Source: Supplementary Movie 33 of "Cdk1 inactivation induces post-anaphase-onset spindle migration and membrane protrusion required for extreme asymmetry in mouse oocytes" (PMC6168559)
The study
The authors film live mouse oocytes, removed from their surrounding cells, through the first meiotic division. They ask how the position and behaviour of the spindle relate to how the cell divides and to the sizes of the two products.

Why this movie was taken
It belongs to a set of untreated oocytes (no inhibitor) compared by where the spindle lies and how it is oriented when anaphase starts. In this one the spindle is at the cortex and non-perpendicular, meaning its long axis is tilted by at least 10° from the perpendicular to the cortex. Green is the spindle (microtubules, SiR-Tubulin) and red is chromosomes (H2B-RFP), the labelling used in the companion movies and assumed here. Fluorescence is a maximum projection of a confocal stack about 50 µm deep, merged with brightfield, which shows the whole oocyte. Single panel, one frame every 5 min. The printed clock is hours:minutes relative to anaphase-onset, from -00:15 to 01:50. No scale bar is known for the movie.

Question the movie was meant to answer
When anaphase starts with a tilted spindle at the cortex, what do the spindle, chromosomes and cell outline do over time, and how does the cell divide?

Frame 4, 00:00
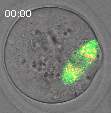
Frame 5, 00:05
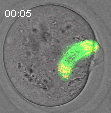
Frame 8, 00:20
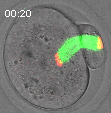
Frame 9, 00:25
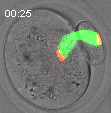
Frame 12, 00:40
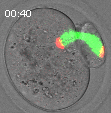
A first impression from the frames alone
Three successive turning phases share one sense, so the outer half-spindle turns by nearly half a turn. Frames: the chromosome axis turns as the sets enter separate compartments (00:00-00:20), the bent spindle then swings around the waist (00:25-00:50), and the bridge and polar body finally travel around the egg (00:50-01:50). Seen from the same side, all three turn toward the flank that furrowed first. By eye the outer half ends roughly 150-160° from its direction at anaphase onset. Established: furrowing and chromosome attraction to the cortex can rotate meiosis II spindles. Inference: three separate mechanisms sharing a sense by chance is possible, but a persistent torque may be set by the first one-sided furrow, or by chirality of the actomyosin cortex.

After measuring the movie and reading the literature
Bent egg spindle keeps turning one way
In one dividing mouse egg, the spindle bends as one end enters the budding polar body and then the whole bent spindle swings the same way for over an hour, about 140 degrees for its outer half as seen in the image plane; the cause is untested.

What the tests could not settle comes first. The movie is a 2D projection, so a common plane is untested; no force was perturbed; no second tilted, protruding oocyte was measured; and rotation of the egg body inside its coat could not be tracked. The cause of the turn is therefore open.

What is seen is one mouse oocyte whose spindle, tilted at anaphase, keeps turning one way. The chromosome axis goes clockwise from 48 degrees to -76 by 01:40, and the outer half-spindle turns about 142 degrees, slightly less than the 150-160 judged by eye. The zona barely rotates.

Two corrections follow. The turn does not belong to the outer half: the inner half turns about 106 degrees. And the pixels show two modes. Until 00:30 the spindle mainly bends, reaching about 65 degrees. Afterwards both halves turn together with the bend at 44-65 degrees. The bridge moves about 70 degrees around the egg from 00:25, overlapping the swing. The turn is not perfectly smooth or rigid: a quarter of inner-half steps go the other way, and the outer half's angle to the egg radius drifts.

Phases of one connected body need no separate torque to share a sense. The likeliest account is passive: a spindle that doubles its chromosome separation in a confined polar body folds into the free space. In this oocyte the pole enters at the protrusion's upper edge, with an empty lobe below. But in Movie 7 the pole enters near the middle and the spindle still turns, which counts against off-centre entry as the general cause. The first notch lies on the same flank as the empty lobe, so a furrow cue cannot be separated here; Movie 1 seems to turn away from its deeper notch, with frames too sparse to be sure.

Bending with same-way turning occurs in 3 of 5 movies with a polar body (33, 7, 1). Movie 30 rattles back and forth, and Movie 3's axis turns slightly counter-clockwise. Three clockwise cases do not show handedness, and one stills series appears to bend the other way. Bridge travel was measured only in Movie 33. Movie 31 forms no polar body.

Fig. 8f shows the early bend of this oocyte; the passages and figures read discuss migration and asymmetry, not turning. In meiosis II, furrowing plus chromosome attraction to the cortex already rotates the spindle in a direction that is not predetermined. What remains is a longer, later turn of a bent meiosis I spindle, fully followed in one oocyte.

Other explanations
1) First one-sided furrow plus attraction of chromosomes to the cortex, as in meiosis II (about 20%). FOR: first notch on the lower flank, turn that way. AGAINST: after both flanks have furrowed by about 00:20 the turn continues for 80 min; in Movie 1 the deeper notch at 08:00 is by eye on the flank away from which the outer half turns, though one 30-min frame cannot order the notches; in Movie 7 notch order was not clear.
2) Chirality of the actomyosin cortex (about 5%). FOR: Movies 33, 7 and 1 turn clockwise (3 of 3, p = 0.25 two-sided), and Movie 3's small bend has the same sign (4 of 4, p = 0.125). AGAINST: Movie 3's axis turns the other way, Movie 30 alternates, Supplementary Fig. 2c appears by eye to bend slightly counter-clockwise; viewing face unknown.
3) Egg body rotating inside the zona in the late phase (about 10%). FOR: bridge and inner chromosomes move together. AGAINST: no coherent interior turn found, but the test was too weak.
4) Other or mixed causes, including re-rounding of the egg and movement out of the plane (about 15%). Not tested.
5) Stage or image rotation, or splicing: excluded as main cause by the near-still zona and continuous clock.

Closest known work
Nearest opened: PMC8448345 (passages), mouse meiosis II. Same: furrow ingression plus attraction of chromosome clusters to the cortex rotates the anaphase spindle; a slight initial asymmetry sets the direction, which is not predetermined; with PLK1 inhibited some spindles spin around the periphery. Left as new: in meiosis I, after the polar body forms, a bent spindle with bridge turns on for over an hour; one oocyte fully followed.
PMC3179692 (opened, passages): second polar body; unilateral furrow and cap protrusion rotate the spindle, then bilateral furrows cut. Same differences.
PMC6168559 (source, opened): same oocyte, turning unremarked in the passages read; cites an earlier proposal that the meiosis I spindle turns 90 degrees after anaphase.
PMC7341875 (opened, word search): follow-up on spindle length and speed; no passage on turning returned.
PMC10775986 (not opened, abstract only): C. elegans meiotic spindle bending on loss of crosslinkers.
PMC7760350 (not opened, abstract only): tethered polar bodies in ascidians.

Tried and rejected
Missing tests that could not be run: 3D tracking (only a 2D projection), force or inhibitor tests, and turn sense against tilt in a second tilted, protruding oocyte (five-movie limit reached). Egg-body rotation from cytoplasmic texture and block matching: correlations too low, no conclusion, although a synthetic 7 deg turn was recovered. Waist position at 00:05-00:20 unstable because no constriction exists yet; mid-length used instead. Half angles at 00:00 and 01:40 threshold-sensitive; none computed after 01:40. Movie 1 after 09:30 and Movie 30 after 01:50 failed to track and were ignored. Fixed handedness not supported. Off-centre entry as the general cause came out against in Movie 7.

